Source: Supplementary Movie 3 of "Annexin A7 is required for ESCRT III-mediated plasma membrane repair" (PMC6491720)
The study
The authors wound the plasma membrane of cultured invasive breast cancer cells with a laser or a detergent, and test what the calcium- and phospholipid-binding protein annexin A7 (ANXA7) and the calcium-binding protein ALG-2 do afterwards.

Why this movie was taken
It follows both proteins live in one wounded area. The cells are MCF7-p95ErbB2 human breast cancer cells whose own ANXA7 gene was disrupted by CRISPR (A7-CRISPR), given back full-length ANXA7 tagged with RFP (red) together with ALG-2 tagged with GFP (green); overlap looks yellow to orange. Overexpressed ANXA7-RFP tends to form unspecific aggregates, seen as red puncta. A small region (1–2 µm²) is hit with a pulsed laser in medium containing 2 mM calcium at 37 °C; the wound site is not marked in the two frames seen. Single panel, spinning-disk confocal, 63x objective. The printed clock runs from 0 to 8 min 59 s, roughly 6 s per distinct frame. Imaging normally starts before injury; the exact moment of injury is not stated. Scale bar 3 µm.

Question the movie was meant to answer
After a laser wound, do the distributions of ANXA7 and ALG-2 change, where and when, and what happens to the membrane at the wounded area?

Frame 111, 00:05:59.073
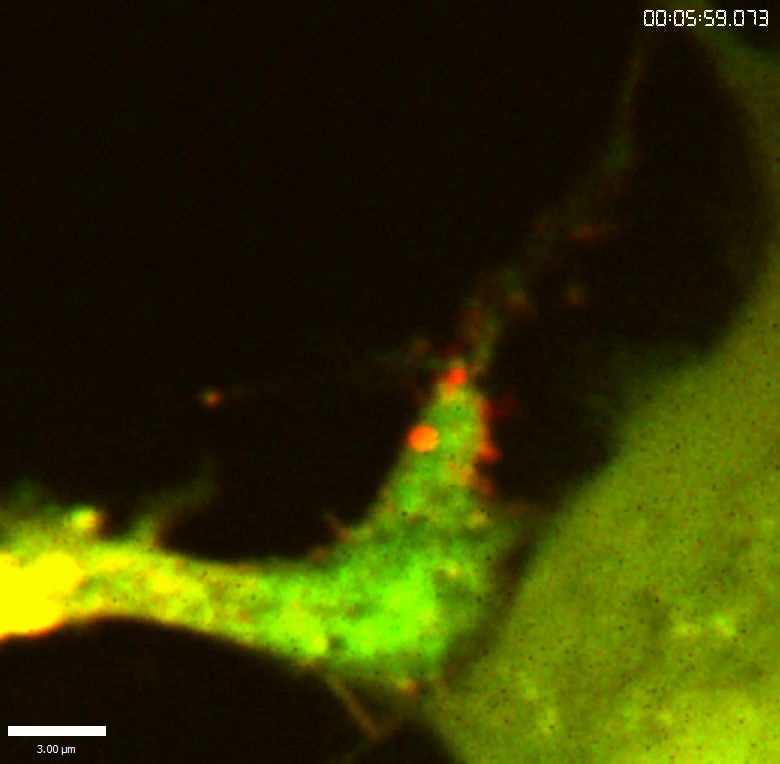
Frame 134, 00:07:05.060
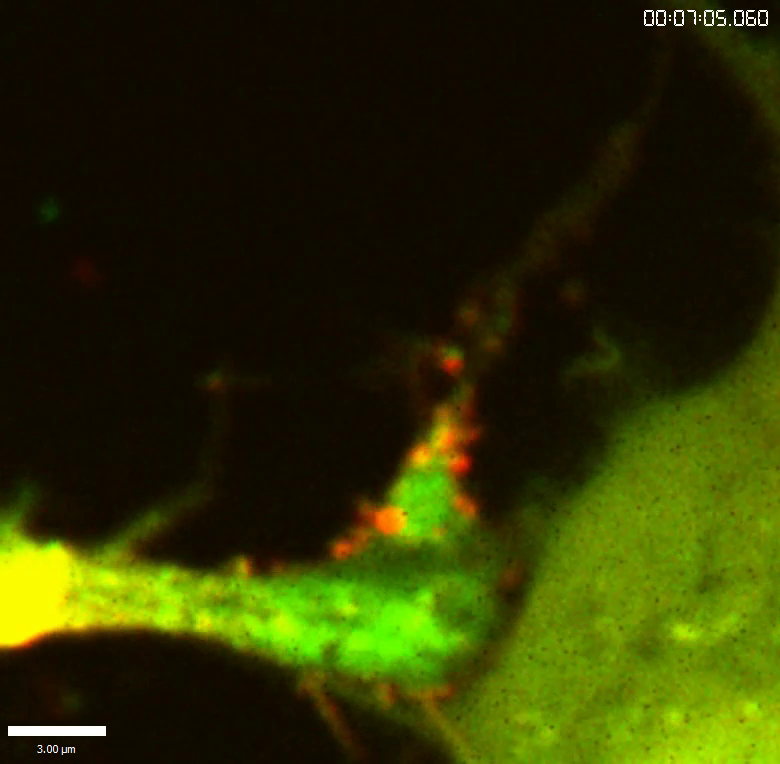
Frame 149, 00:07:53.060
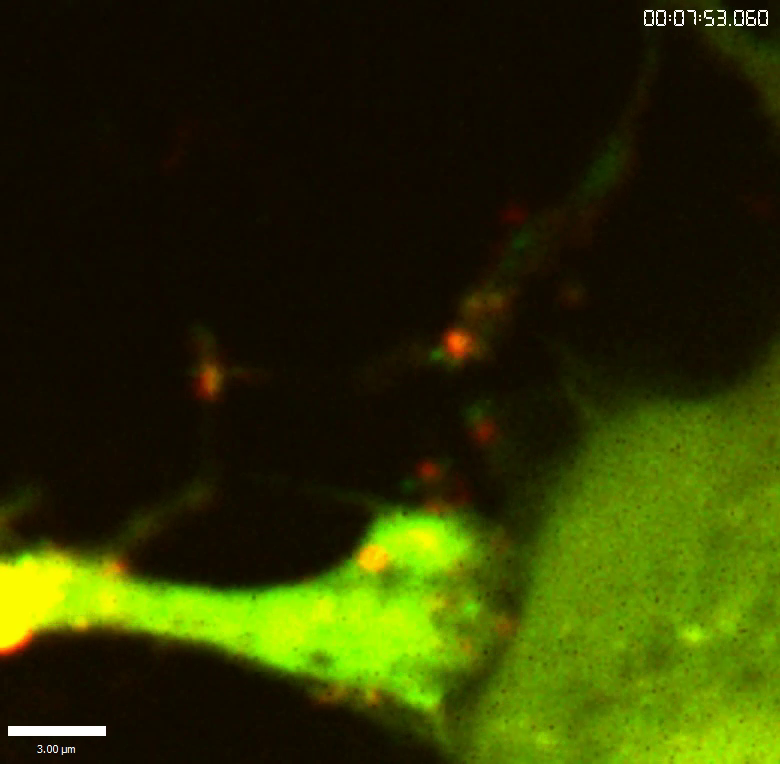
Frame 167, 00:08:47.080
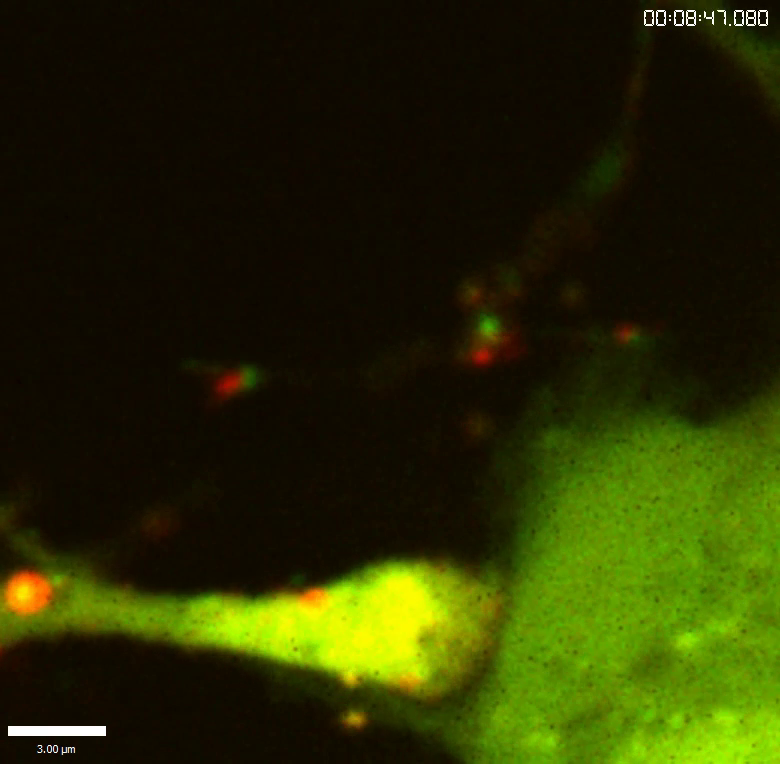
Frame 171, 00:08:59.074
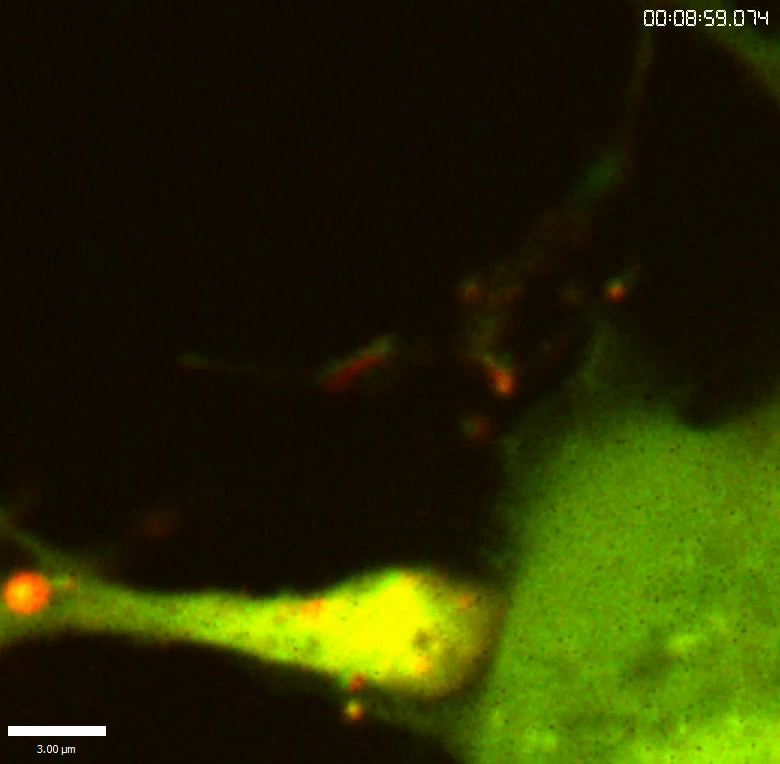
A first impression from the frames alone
Near-synchronous switch: edge beads vanish, the interior regains ANXA7 and the dense mass starts to disperse. Seen: at 7:41 ANXA7 sits in edge beads around a granular ALG-2-rich interior split by a dim band. By 7:53 most concave-edge beads are gone, the interior is smooth and shared, and the band has largely filled; by 8:11 the lobe mass has broken up. Known: annexin binding to membrane and ALG-2 target binding are calcium dependent and reversible. Inference: a threshold-like fall in calcium after resealing releases both proteins at once across many micrometres, minutes after injury. The suddenness after a slow build-up suggests cooperative unbinding and deserves measurement. Inflow from the shrinking mass, thickening or focus change could contribute.

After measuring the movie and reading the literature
Repair proteins let go quickly late in healing
In one wounded breast cancer cell, about seven and a half minutes into the recording, two calcium-dependent repair proteins changed within about 6-12 seconds from a beaded, granular pattern to a smoother spread, and the large clump beside them shrank over the next half minute.

The cause was not tested: there is no calcium or dye channel, no z-stack, and only 6 s sampling. The fast release of both proteins is one event in one cell, and none of the 3 other cell movies opened repeats it.

What is seen is still clear. After a laser wound, ANXA7 and ALG-2 gather over minutes into beads, granules and one dense mass. Between 7:41 and 7:53 the beads beside the inert aggregate disappear, the interior becomes smoother and regains ANXA7, and the dim band fills. Lobe ANXA7 rises 10.9 and 12.4 MAD above the usual step in successive intervals, and red granularity falls 8.1 MAD in the first. The neighbouring cell, the inert aggregate and a static edge stay steady, so gain or focus is unlikely.

The first reader's wording is too strong in two ways. The change is staged: shaft ALG-2 rises by 7:41, the lobe by 7:47, and the mass loses most signal from 7:53 to 8:11, though clipping may hide its onset. And bead loss is partial: peaks in the concave zone go 16, 9, 10, 14 as new ones appear at the neck, and bottom and right beads persist.

The simplest reading is that local calcium drops once the wound seals and reversibly bound protein returns to the cytosol. Debris that stays beaded in calcium-rich medium fits this. Movie 4 partly fits: ALG-2 leaves a dense cluster mostly in two 6 s steps (bright pixels 1292, 390, 231) while cytosolic ALG-2 rises. But there ANXA7 leaves slowly, ALG-2 was already declining, and clipping may sharpen the step. Movie 5 shows slow loss, and Movie 1 shows no switch. Inflow from the mass and contraction probably add to the lobe signal, and shedding of some beads is not excluded. A cooperative threshold is untested.

The paper's Fig. 4g stops at 7:41. Its Fig. 4b and 4e curves show signals falling, 4e abruptly, and the text says ALG-2 clears in control cells; I found no discussion of a switch or of ANXA7's return. Annexin A1 returning to the cytoplasm after pore removal is published and read as evidence of repair (PMC3931818), so this is a new case of a known kind. The lead worth following, from one movie, is ALG-2 leaving dense clusters before ANXA7. A calcium indicator with an entry dye, at 1 s or faster in unsaturated z-stacks, would test it.

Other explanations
Inflow from the dispersing mass: main cause 18%, and likely a contributor. For: the shaft peaks then falls and the lobe gains as the mass loses; diffusion over a few micrometres is faster than 6 s, and clipping can hide an earlier start of mass loss. Against: inflow does not itself remove beads or granules, though added smooth signal can lower relative granularity.
Contraction/thickening: main cause 12%. For: area falls throughout, and lobe red keeps rising 167 -> 194 from 8:11 to 8:59 as area falls 43.6k -> 36.3k. Against: it does not explain smoothing in 6 s.
Bead shedding or movement out of plane: 6%. The paper documents shedding up to 7:41 and red spots are seen above the lobe at 7:47; individual beads were not tracked, so shedding of some is not excluded. It does not explain the interior gain.
Focus or display change: 4%. Neighbour, aggregate and static edge are steady 7:41-7:53; the sharpness dip at 7:59 is a small point for it.

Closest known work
Nearest opened: PMC3931818 (passages). Annexin A1-YFP goes to the membrane and returns to the cytoplasm in neurites and blebs after toxin pores are removed, and the authors take this as the sign of restored calcium. Same: reversible annexin release in thin cell parts. Differs: A1 not A7, toxin not laser, no ALG-2. What is left as new: the late ANXA7/ALG-2 release itself (1 movie) and the order of the two proteins (1 movie).
PMC6491720 (source, opened): recruitment, shedding and decay curves.
PMC10882027 (review, passages opened): nothing returned on ANXA7/ALG-2 release timing.
Abstracts only: PMC10907313, PMC9436306 (ALG-2 calcium-dependent membrane binding); PMC8877144 (annexin trafficking after laser injury); PMC10634317 (ANXA7 condensates).

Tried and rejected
Duplicate or spliced frames: removed before measuring. Gain and focus: judged unlikely from neighbour, aggregate and edge. Directional front: broad change in 30-px bands, but 6 s sampling cannot separate synchronous release from diffusion. The first edge-bead area measure was too noisy (0-261 px) and was replaced by peak counts and viewing; those counts recover partly by 7:59 and did not support full bead loss. The aggregate finder chose a wrong spot at frame 152, and half-area merges neighbouring beads, so only peaks are used. Total-release measurement abandoned because of clipping. Bead-by-bead tracking not done. Searches for annexin release gave one direct match, PMC3931818.

